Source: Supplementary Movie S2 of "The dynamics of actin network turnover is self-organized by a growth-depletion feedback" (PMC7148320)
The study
The authors rebuild actin turnover from purified proteins, without cells. Agarose beads, about 60 µm across on average, are coated with formin (mDia1), which nucleates and elongates actin filaments. The solution contains actin (from rabbit muscle), profilin, capping protein, the filament-severing protein cofilin and CAP1, which helps recycle actin monomers. They vary the cofilin concentration and follow the networks.

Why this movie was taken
It follows many beads in one field for about an hour. Only the cofilin fluorescence channel (mCherry-cofilin) is shown, in a false-colour scale from black through red and yellow to white, apparently dim to bright. Actin is not shown. The text implies 2 µM cofilin, but the legend gives no number. Confocal microscopy; the clock is in minutes:seconds, 00:00 to 59:30, about 30 s per frame. Zero is shortly after the reaction was started. Scale bar 100 µm.

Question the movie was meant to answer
How do the beads and the cofilin signal around them behave over the hour?

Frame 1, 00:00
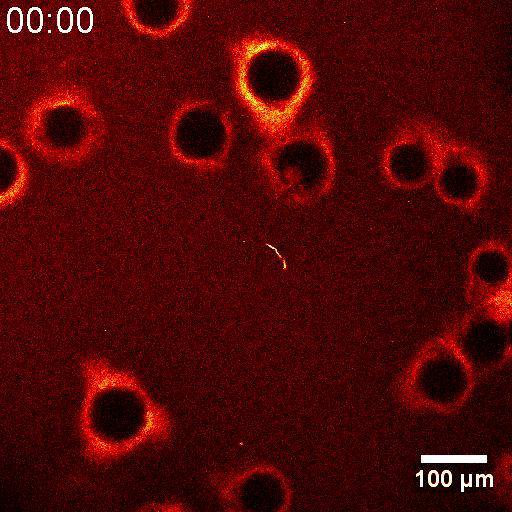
Formin anchored on each agarose bead nucleates actin filaments and stays on their growing barbed ends, adding profilin-delivered ATP-actin at the bead surface. New subunits should therefore push older ones outward. As filaments age and lose phosphate, cofilin binds their sides and severs them, while capping protein blocks stray barbed ends. CAP1 helps depolymerise filaments and recharge monomers with ATP, so assembly and disassembly could in principle balance. The experiment asks whether beads hold such a balance for an hour, or whether their networks grow, shrink, break or move the beads.

The networks are already built and carry cofilin at clock zero: mCherry-cofilin is enriched above the solution in a shell around every bead, while the bead interiors are mostly dark, although one holds a faint spot. Because actin is unlabelled here, the shell reports cofilin-bound filaments rather than total actin. Shells range from thin, fairly even rings to thick, lopsided coats with pointed extensions, so filament density or cofilin loading already differs between beads and around single beads. Some close neighbours share signal across the gap, suggesting that their networks touch or entangle, though out-of-focus material could contribute. One bright, curved strand lies free in solution, possibly a cofilin-decorated actin bundle. A single frame cannot show whether subunits are turning over.

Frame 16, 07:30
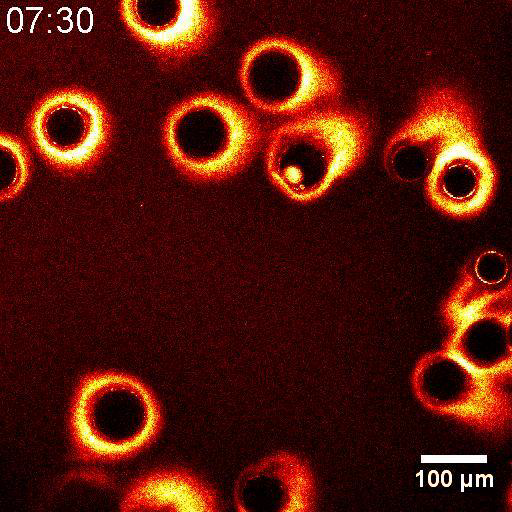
The networks are gaining cofilin-decorated actin faster than they lose it, and several coats turn around beads that stay still. mCherry-cofilin rises around nearly every bead while the solution dims, which suggests that cofilin is moving from solution onto filaments. Without an actin channel, network growth and denser cofilin loading cannot be separated.

The lower-left bead's three pointed extensions swing counterclockwise by about 130° as they round up. The left-hand bead's coat turns about 200° clockwise, while speckles on that bead's rim, once visible, stay in place. Opposite senses rule out one shared rotation of the fluid; probably tilted filaments grow from the anchored bead and push their network sideways.

Around several beads a dimmer zone now separates the bead from the brightest shell. This fits fresh ATP-actin at the surface, which cofilin binds only after it ages. In the study's two-channel movie of one bead, actin does fill such a gap, and the thin rim on the bead holds actin as well as cofilin.

The free strand shortens to fragments and is gone by about 04:00, through severing or drift out of focus. The spot inside one bead brightens, possibly actin in an agarose pocket.

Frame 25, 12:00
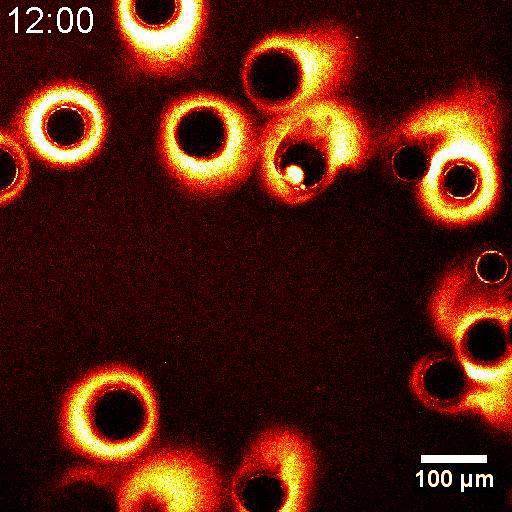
Two beads begin to spin inside their coats while the networks keep accumulating cofilin and become lopsided. The bead at the top edge starts turning counterclockwise at about 09:00–09:30 and the rightmost bead of the upper chain at about 10:30, after both had held still; their rim speckles move together, at roughly 35° and 20° or more per minute. The rightmost bead's bright outer coat does not turn with it, so the surface slides past its own network. Growth torque between bead and network probably persists until whatever held the bead, perhaps contact with the glass, gives way.

The lower-left coat still turns counterclockwise around its bead, while the left-hand coat's clockwise turning slows. Meanwhile the upper central bead extends a longer tail on one side as its opposite side thins, and one bead in the right-hand cluster keeps only a faint rim over much of its surface. In Arp2/3 networks, growth at a bead stretches the older shell until it ruptures (PMC2738636); stress here, combined with cofilin weakening, may act similarly, though this movie shows neither stress nor severing.

The bead with the internal spot keeps its orientation while its coat reshapes. No bead travels appreciably, and the solution dims further.

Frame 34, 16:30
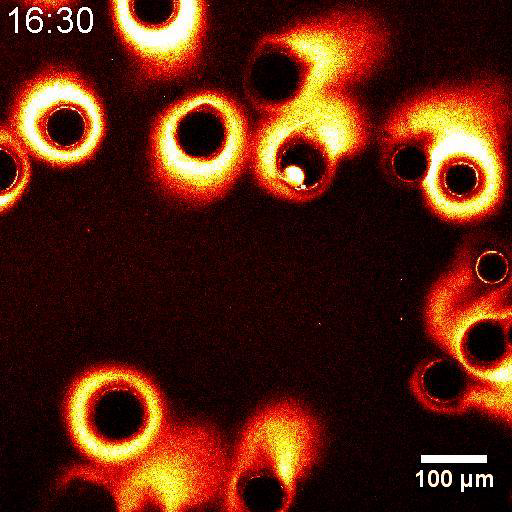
The bead networks are now diverging: some shells give way to one-sided tails while others stay closed. The upper central bead steadily loses its remaining cofilin rim, which falls to about half over the interval, while its tail lengthens by roughly 50 µm and merges with its neighbour's coat. The bead stays put, so the network moves away from it. Formin-driven growth probably keeps feeding the tail after the weak side yields, but the dark side may carry young actin that cofilin has not yet bound. The lowest bead's tail also lengthens and spreads from a narrow, bright root.

Closed shells instead slide around their beads. The rightmost bead of the upper chain turns about 110° more at roughly 24° per minute and the top-edge bead turns faster, both counterclockwise. At the lower-left bead the coat turns counterclockwise by about another 65° while the rim speckles hold still, and it becomes more even. The left-hand bead's coat thickens on one side without opening. A network that encloses its bead may thus turn torque into sliding, whereas an opened one grows away; this link is a guess. The solution dims further, consistent with continued cofilin uptake, so the system has not reached a steady state.

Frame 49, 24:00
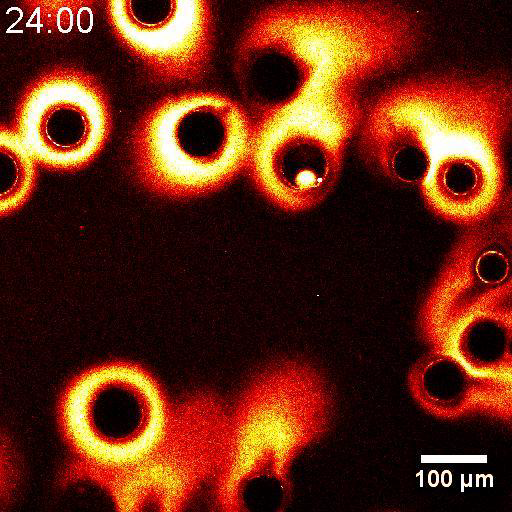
Three more beads start to spin, which makes turning against the network a common behaviour rather than an exception. The lower-left bead begins at about 18:30, clockwise at roughly 20° per minute, as its coat stops turning counterclockwise. The left-hand bead follows at about 19:30, counterclockwise at 30° per minute, inside an outer coat that now holds still and has joined its neighbour's. Both beads therefore turn opposite to their coats' earlier motion, as expected if the same bead–network torque now moves the bead instead of the coat. The bead with the internal spot starts at about 21:30 and turns roughly 50° counterclockwise by 24:00, spot and rim speck together. The different starting times and opposite senses make a shared swirl of fluid unlikely.

The central-left bead's rim stays still while its coat slides slowly clockwise, thick on its far left and thin on its upper right; between about 21:30 and 23:00 a cleft opens in the thin part. Growth stress and cofilin severing probably outmatch filament entanglement there.

The lowest bead's tail gains about 60 µm and becomes rooted on two sides. The upper central bead regains only a trace of cofilin on its dark side. The solution dims further.

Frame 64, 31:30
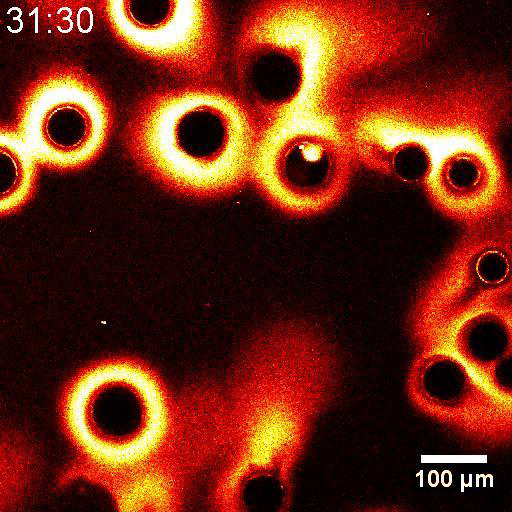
The networks keep sliding around their beads, and breaks in them do not last. The cleft in the central-left bead's coat is carried clockwise with the coat, while new notches form near the same thin place and another travels around the underside; by about 29:00 they have flattened. The bead's rim speckles stay in place throughout, so coat moves over a still surface. Sliding network and formin-driven growth probably fill the gaps together, and this channel cannot tell their shares.

The spinning beads turn at nearly constant rates: the left-hand bead by about 230° and the bead with the internal spot by about 140°, counterclockwise, and the lower-left bead by about 160° clockwise. Their coats do not turn with them, so bead–filament attachments must slip, or break and re-form. Steady turning suggests a sustained torque, probably from continued filament growth at the surface.

Opened networks keep spreading. The lowest bead's tail reaches roughly 50 µm farther with a faint outer end, as expected if severed fragments disperse, and its rim stays fixed. In the right-hand cluster, a bead moves in from the edge beside its neighbour as the cofilin-rich band between the beads bends; entangled network may be pulling or pushing it.

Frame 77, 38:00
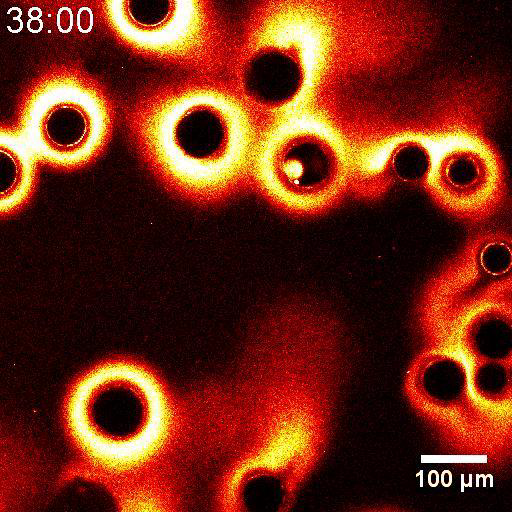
Closed shells hold their size while the beads inside them spin. The lower-left and left-hand shells barely change, which would fit actin addition nearly matching loss, though their brightest cofilin signal is clipped; meanwhile the lower-left bead turns about 130° clockwise and the left-hand bead about 195° counterclockwise. The bead with the internal spot turns another 140° or so within a nearly symmetric coat. Visible coat asymmetry therefore is not needed to keep a bead turning.

At the central-left bead, the bright arc on the rim stays near the top until about 36:30 and then starts to move counterclockwise, opposite to the coat's earlier clockwise sliding. This repeats the switch from moving coat to moving bead, within a coat that stays closed and becomes more even.

The lowest bead's far tail fades and blurs while its root stays bright and wraps further around one side, probably because formin still supplies filaments there while severed, cofilin-decorated material disperses.

In the right-hand cluster, the incoming bead advances about 30 µm as the bead above shifts slightly the other way. The cofilin-rich band between them bends into an S but does not break, so the shared network deforms under load; whether it drives the beads or flow does is unresolved.

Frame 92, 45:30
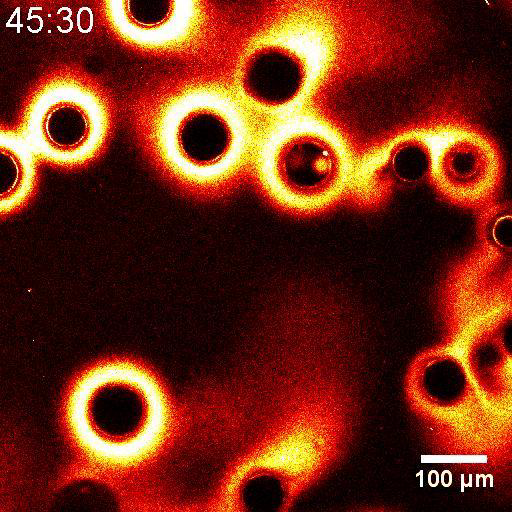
The bead networks both spin their beads and carry them, with most travel in the right-hand cluster. There the largest bead slides almost wholly out of the field, the bead above it moves about 45 µm up and outward, and the small bead between climbs along its neighbour, which stays nearly still. The cofilin-rich band straightens without visibly breaking. Because these beads move in different directions, uniform drift cannot be the cause; entangled networks or local flow probably are. The small bead's dark disc shrinks and fills with signal, and the disc of the rightmost bead in the upper chain shrinks too, so both are probably leaving the focal plane.

The central-left bead now turns counterclockwise at about 25° per minute, and its bright rim arc travels from the upper left to the lower right by way of the underside. The internal-spot bead and the left-hand bead keep their rates of about 20° and 30° per minute, and the lower-left bead still turns clockwise inside a shell of unchanged size. The bead moving up along the right edge, which had kept its orientation, begins to turn counterclockwise after about 42:00.

The upper central bead's formerly open side gains a more continuous cofilin rim, strengthening the case for formin-driven rebuilding, though its coat now merges with two brightening neighbours. The lowest bead's far tail keeps dispersing.

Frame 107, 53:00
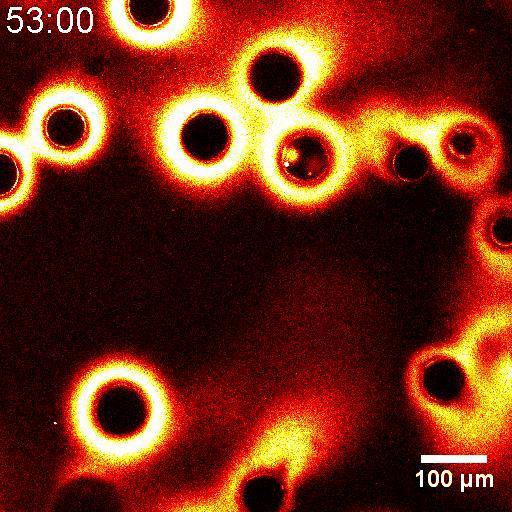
Network linking the beads is still being rearranged, and around the internal-spot bead it now moves with the bead. That bead turns another 160° or so, its inner coat turns the same way at roughly half that rate, and the cofilin-rich bridge on its right side sweeps upward in the same sense. The turning bead therefore probably drags entangled filaments. A local swirl of fluid is less likely, because the middle bead of that chain neither moves nor turns while the rightmost one rises about 30 µm, and because the lower-left bead spins the other way.

At the right edge, a bead that had little more than its thin rim acquires a broader cofilin coat as the plume joining it to the cluster below thins. It turns counterclockwise at about 26° per minute as the coat surrounds it, the state shared by the other spinning beads. Its coat is probably part swept-in network, part formin-driven growth. In the cluster, the small bead's dark disc almost fills with signal, supporting its departure from focus.

The upper central bead's coat becomes much brighter on its once-dark side and more even, further evidence of rebuilding, but its rim does not turn. The lower-left shell again holds its size.

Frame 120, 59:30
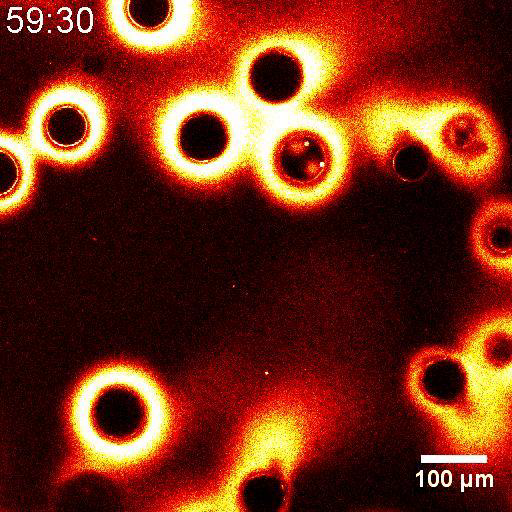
The bead networks end the hour in different states: closed shells still turn against their beads, opened ones stay rooted, and links between beads still remodel. The lower-left shell stays nearly the same size while its bead keeps turning clockwise at about 20° per minute, more than two turns since 18:30. The left-hand bead keeps about 30° per minute and has made over three counterclockwise turns. Such long, even spinning implies that the surfaces still receive energy, probably from filament growth, though turnover itself was not measured.

The internal-spot bead turns another 150° or so, completing about two turns since 21:30. Its coat stays closed as the cofilin-rich bridge on its right thins next to it and gathers around the neighbouring beads. Probably the linking network is stretching or losing severed filaments.

The right-edge bead's coat evens out as its plume toward the cluster fades, consistent with separation and continued formin-driven growth. Its dark disc shrinks, and the chain's rightmost bead fills with signal, so both probably shift out of focus. In the cluster, a dim disc becomes darker again where the small bead had faded, perhaps its return. The lowest bead's tail swings more upright, still rooted at the bead, whose rim has never turned.

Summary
Formin on the beads probably adds fresh actin at the surface and pushes older filaments outward, where mCherry-cofilin binds and can sever them; CAP1 would recycle the monomers. Networks already carry cofilin at 00:00. Until about 24:00 cofilin builds up around most beads while the solution dims, consistent with transfer onto filaments. A dimmer zone next to several beads by 07:30 fits young actin that cofilin has not yet bound.

From the start some coats turn around still beads: the lower-left one counterclockwise, the left-hand one clockwise. Beads then begin to spin at different times: the top-edge bead (about 09:00), the rightmost bead of the upper chain (10:30), lower-left (18:30), left-hand (19:30), internal-spot (21:30), central-left (about 37:00) and right-edge (after 42:00). Rates settle near 20–30° per minute; only the lower-left bead turns clockwise.

Other networks open. The upper central shell thins steadily until about 17:00, then regains a rim. The central-left coat forms travelling clefts that flatten by 29:00. The lowest bead keeps a rooted tail whose far end disperses after 31:30. Linked beads in the right-hand cluster shift by tens of micrometres after 24:00.

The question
The movie answers this largely. Most beads keep cofilin-rich networks for the hour, and at least seven spin, several for more than two turns. The authors' legend likewise describes spinning and translation at ideal cofilin concentrations. Beads with one-sided networks (lowest, middle of the upper chain, lower-left of the cluster) never turn, and travel is mostly confined to linked beads in the cluster. The movie does not show whether steady shells turn over, because actin is unlabelled and bright cofilin signal is clipped. One cofilin concentration, uncertain here, cannot reveal dose dependence.

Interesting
First, the left-hand, lower-left and central-left beads each spin opposite to the sense in which their coats had turned. This suggests one torque between bead and network that moves whichever part is freer. Neighbours start separately and differ in sense, so a shared swirl is unlikely. mDia1 does rotate relative to its filament as it elongates (PMC5698482), but a fixed molecular handedness alone would not predict both senses; tilted growth might. Passive tracers, uncoated beads and latrunculin would test this.

Second, the upper central bead's opened side regains cofilin, suggesting that formin-driven growth rebuilds shells. I am moderately confident, since neighbouring network could slide in. Cutting an isolated shell with a laser, then adding differently labelled actin, would show whether new actin fills the gap from the bead outward.

Third, a thin speckled cofilin rim stays on some beads even where the coat is almost absent (right-edge bead, 12:00–31:30). In the study's two-channel movie this rim also holds actin, so it may be trapped, older filaments; this is a guess. Beads with cofilin but no actin would test whether agarose alone holds it.

